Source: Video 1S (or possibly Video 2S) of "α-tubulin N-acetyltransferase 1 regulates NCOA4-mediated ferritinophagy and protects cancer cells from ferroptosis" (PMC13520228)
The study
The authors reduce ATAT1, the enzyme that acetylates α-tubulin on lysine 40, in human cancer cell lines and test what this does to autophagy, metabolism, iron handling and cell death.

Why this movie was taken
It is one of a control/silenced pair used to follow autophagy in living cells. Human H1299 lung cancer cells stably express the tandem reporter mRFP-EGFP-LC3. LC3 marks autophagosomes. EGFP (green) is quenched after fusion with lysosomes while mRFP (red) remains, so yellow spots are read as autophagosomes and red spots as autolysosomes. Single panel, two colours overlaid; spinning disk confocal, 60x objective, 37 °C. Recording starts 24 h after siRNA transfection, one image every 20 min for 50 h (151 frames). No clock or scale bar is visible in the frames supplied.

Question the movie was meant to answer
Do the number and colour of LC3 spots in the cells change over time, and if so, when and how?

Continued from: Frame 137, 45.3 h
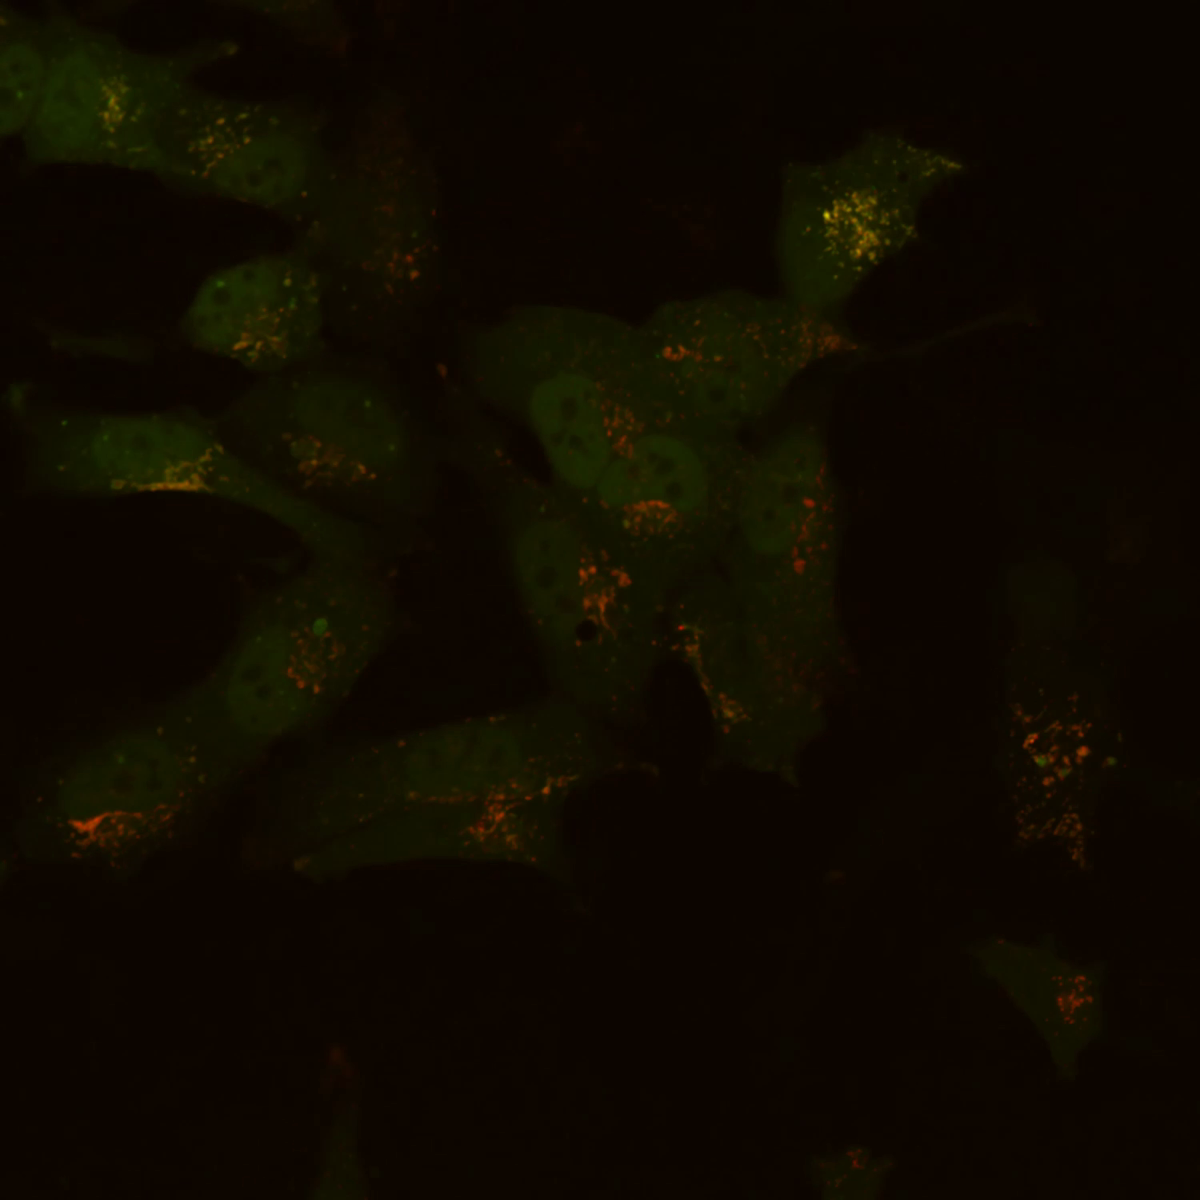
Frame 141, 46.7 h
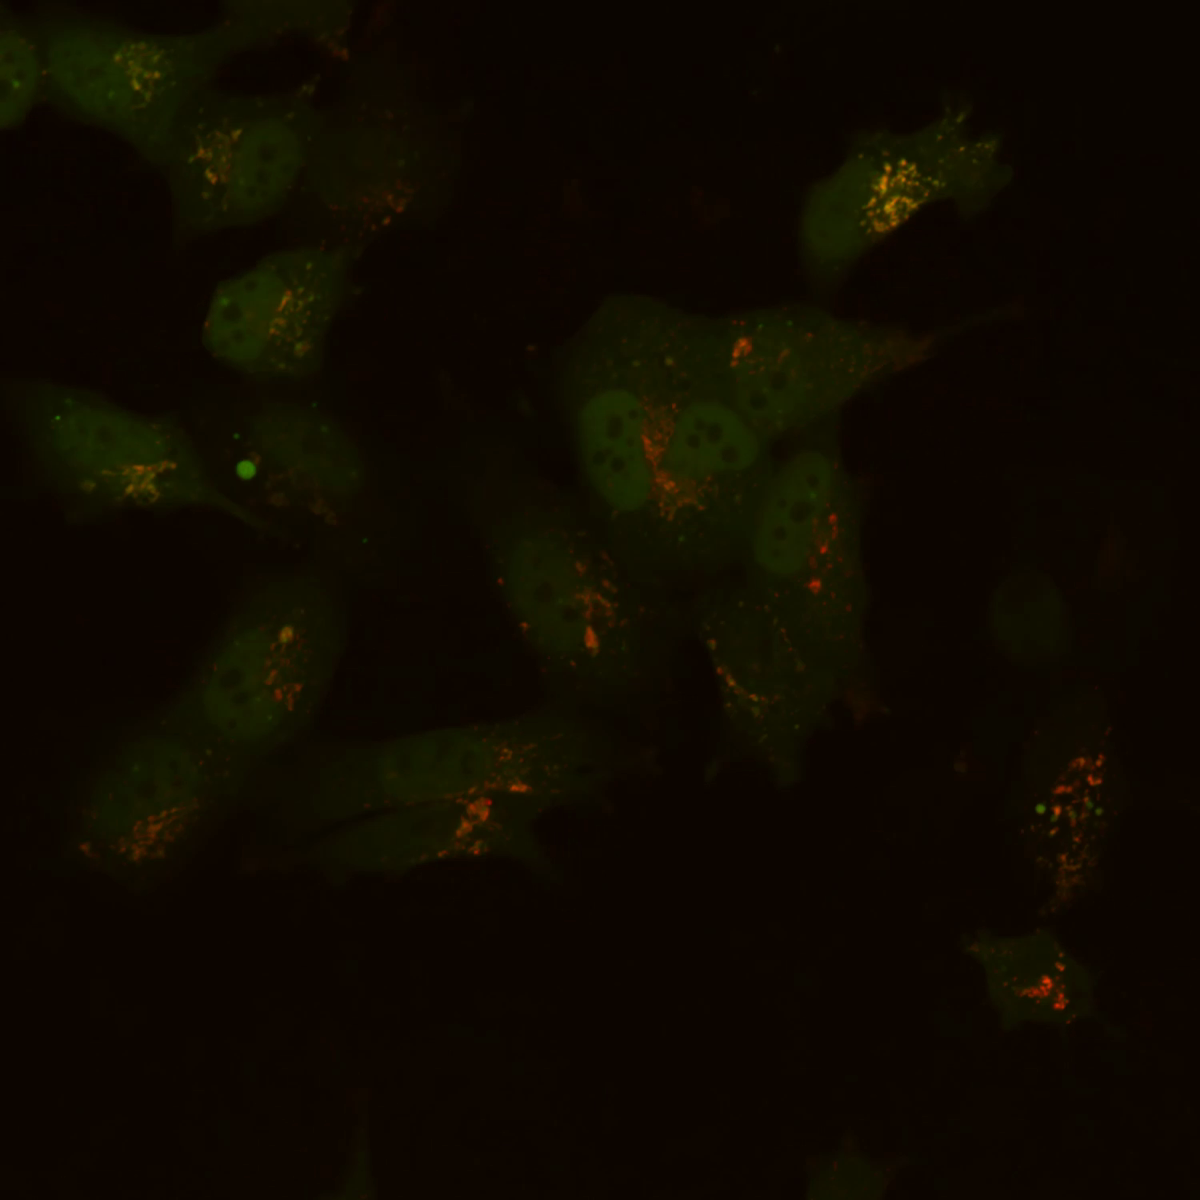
A large vacuole in the lower central cell is acquiring LC3 and then collapsing. The dark space seen at 45.3 h gains a rim by 45.7 h that carries both signals, with mRFP-rich bodies against it, and from 46.0 h a compact mRFP-rich body lies in its place. It was therefore probably a real compartment that fused with autolysosomes, acidified and shrank. LC3 conjugation directly to its membrane is another possibility.

In the left group, the middle cell's EGFP-rich body becomes dual-signal by 45.7 h and stays so, suggesting partial acidification or fusion. A new EGFP-rich sphere appears near the dim cell above at 45.7 h and becomes smaller and brighter; an unquenched aggregate or unacidified compartment entering focus would fit. The isolated right-hand cell's EGFP-rich bodies remain distinct, which argues against their maturation.

Between two central nuclei, separate mRFP-rich clusters join as the nuclei part. These nuclei belong to the two daughters born at 22.3 h, which have stayed neighbours, so they may now share one cytoplasm through fusion or late failure of cytokinesis; overlap of two cells is not excluded. The EGFP-retaining cell leaves the sheet and fans out a ruffled front, its cluster still dual-signal.

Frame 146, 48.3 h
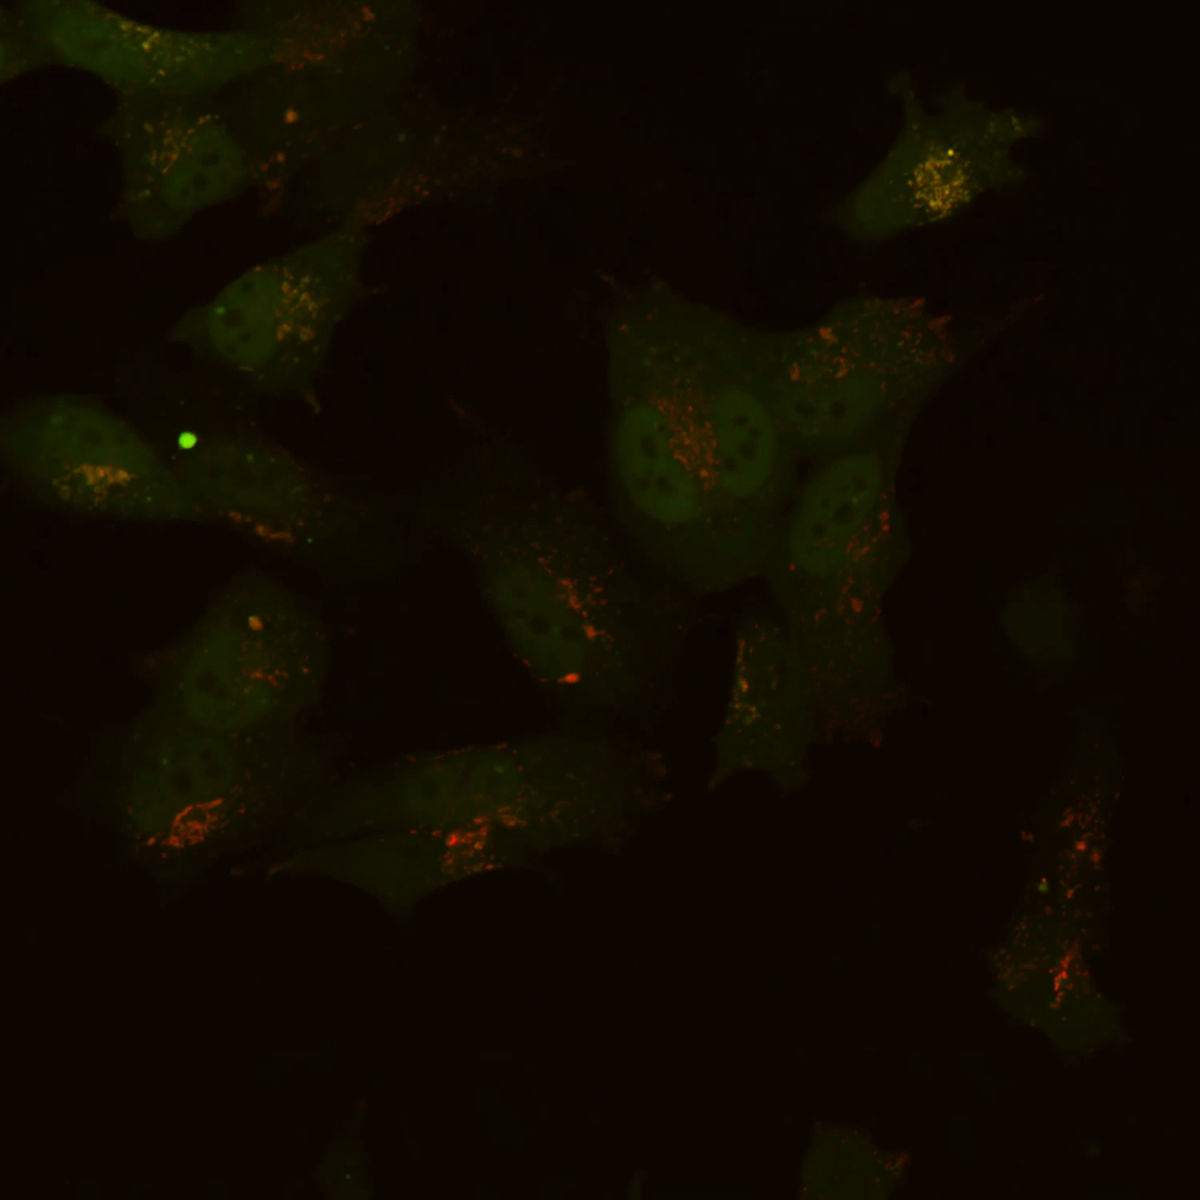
LC3 compartments keep very different fates even within the same cells. The compact mRFP-rich body that replaced the vacuole survives, but from 47.0 h it slides along the nucleus to the cell's edge, away from the main cluster. It is therefore probably an acidic autolysosome, moved outward along microtubules. In contrast, the sphere beside the dim cell roughly doubles in EGFP brightness between 46.7 and 48.3 h while becoming more compact. Its mRFP rises in step, at about the ratio of the soluble haze, so EGFP is unquenched; a condensing aggregate or unacidified compartment fits, although focus may add to the brightening.

The two central nuclei keep sharing one mRFP-rich cluster, with no visible boundary between them, strengthening the binucleate reading. Their upper-right neighbour disperses its acidic focus by 47.0 h, and spots later line its spiky front.

The isolated right-hand cell meets the cell below; its EGFP-rich bodies fade to one weak spot by 48.3 h, so late acidification is possible again. A dim, rounded, spot-poor body stays behind as it moves off, perhaps another cell it had overlain. The departing cell stays less acidified than its neighbours, but most cells are now mRFP-rich.

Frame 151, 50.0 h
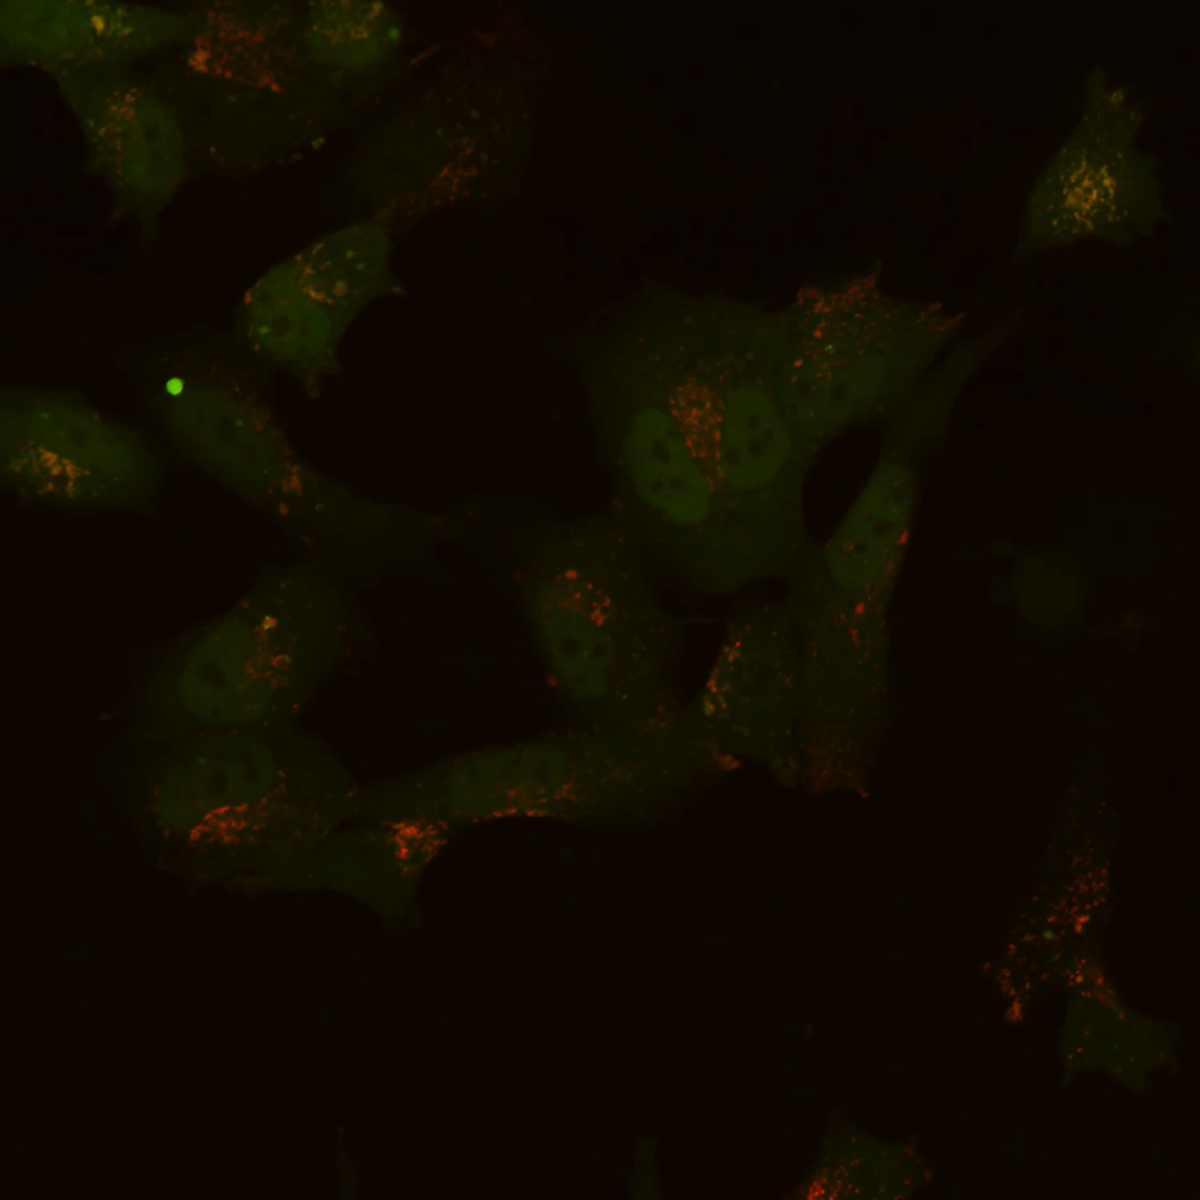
The population ends the recording with mostly acidified LC3 compartments, though cells still differ. mRFP supplies about three quarters of spot signal, against about 63% in the departing cell, whose cluster has itself drifted toward mRFP while lagging behind the rest. The apparently binucleate cell keeps its mRFP-rich cluster between the nuclei. Below it, the vacuole-derived body dims to a faint spot by 50.0 h, through degradation, dispersal or focus, so it was not stable. The bright EGFP-rich sphere stays with the dim cell as its left neighbour pulls away, dimming slightly but still unquenched. The right-hand cell's weak EGFP-rich spot also persists, which weakens late acidification there. The rounded, spot-poor body it left behind shows small projections at 50.0 h; whether it is dying is unresolved.

Migration keeps reshaping the sheet: a gap opens beside the binucleate cell from about 49.0 h as its right neighbour narrows, and the elongated lower cell makes contact rightward while its acidic cluster separates from that of the cell beneath.

Overall, LC3 spots rose from about 6 h to 26-28 h and then held; EGFP was then lost from them gradually, at different levels in different cells but with a shared trend. Without lysosomal block, flux cannot be inferred.

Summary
LC3 leaves the soluble pool to coat autophagosomes. Fusion with acidic lysosomes then quenches EGFP and leaves mRFP. At 0 h most LC3 was diffuse, with sparse, mostly mRFP-rich clusters, fitting modest basal autophagy. By 4-6 h those clusters had become dual-signal in most cells. From about 6 h small dual-signal spots multiplied and spread through the cytoplasm while the EGFP haze dimmed, and spot density kept rising to about 26-28 h, reaching roughly 2.5 times its starting value before levelling off. Formation therefore exceeded clearance, or clearance slowed, for some 20 h.

Divisions from about 14 to 31 h, and probably one at 37-38 h, scattered and shared out these organelles, and daughters usually regathered them beside the nucleus, probably along rebuilt microtubules. From about 26 h spots lost EGFP while their mRFP held, so acidified compartments came to predominate. Cells differed in level but shared the trend: even the cell that left the sheet, the most EGFP-retaining one followed late, drifted toward mRFP. Cells kept migrating. I saw no clear death, but one small cell lifted off at 14 h and a rounded, spot-poor body remained at 50 h.

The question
Yes for number and colour, no for flux. Spot density rose from about 6 h to 26-28 h, then held. mRFP made up about 60-65% of spot signal at 0 h, about half at 4-18 h, 58% at 30 h, 63% at 36 h and about 75% at 50 h. This suggests autophagosome accumulation followed by slow acidification. EGFP bleaching is an unlikely cause, because the diffuse EGFP haze did not fall after 10 h. mRFP resists acid and lysosomal conditions, so old mRFP in lysosomes could contribute, and EGFP still glows at about pH 6, so dual-signal spots can include weakly acidic autolysosomes (PMC4207750).

The other movie of the control/silenced pair shows the same sequence: an early fall in mRFP share, accumulation to about 16-20 h, and a late rise to about 73%. The time course is therefore not specific to one siRNA, and recovery from transfection, ageing medium, crowding or imaging could drive it. That field carries about 1.6 times more spot signal per cell area, but one field each cannot show an ATAT1 effect, and this file's siRNA remains unproven. In mouse fibroblasts, ATAT1 loss scatters autophagosomes and impairs flux (PMC8119952). Flux needs lysosomal inhibition.

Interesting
1. EGFP-rich bodies persist for hours. One ring went to a single daughter at 19.3 h and was followed to about 32.7 h. A bright sphere appears at 45.7 h, shrinks and brightens with both fluorophores in step, and remains at 50 h. They may be aggregates or damaged, non-acidic compartments. Persistence is fairly certain, identity is not. Test with p62, galectin-3 and LysoTracker, then correlative electron microscopy.

2. Nuclei with dark nucleoli stand out from the cytoplasm far more late than at 0 h, in both movies. Soluble EGFP-LC3 and tandem LC3 are known to be enriched in nuclei of other cell lines (PMC2843706), so cytoplasmic LC3 may be depleted while a nuclear pool remains. Confidence is moderate, because flatter cells or a changed focal plane could do this. Test with z-stacks, a nuclear dye, a lipidation-deficient LC3 reporter and fractionation.

3. Two sister cells born at 22.3 h stay neighbours and from about 46 h their nuclei share one mRFP-rich cluster with no visible boundary. Fusion or late failure of cytokinesis is possible, overlap is not excluded. Test with a membrane marker, z-stacks and tubulin imaging, comparing its frequency with and without ATAT1.

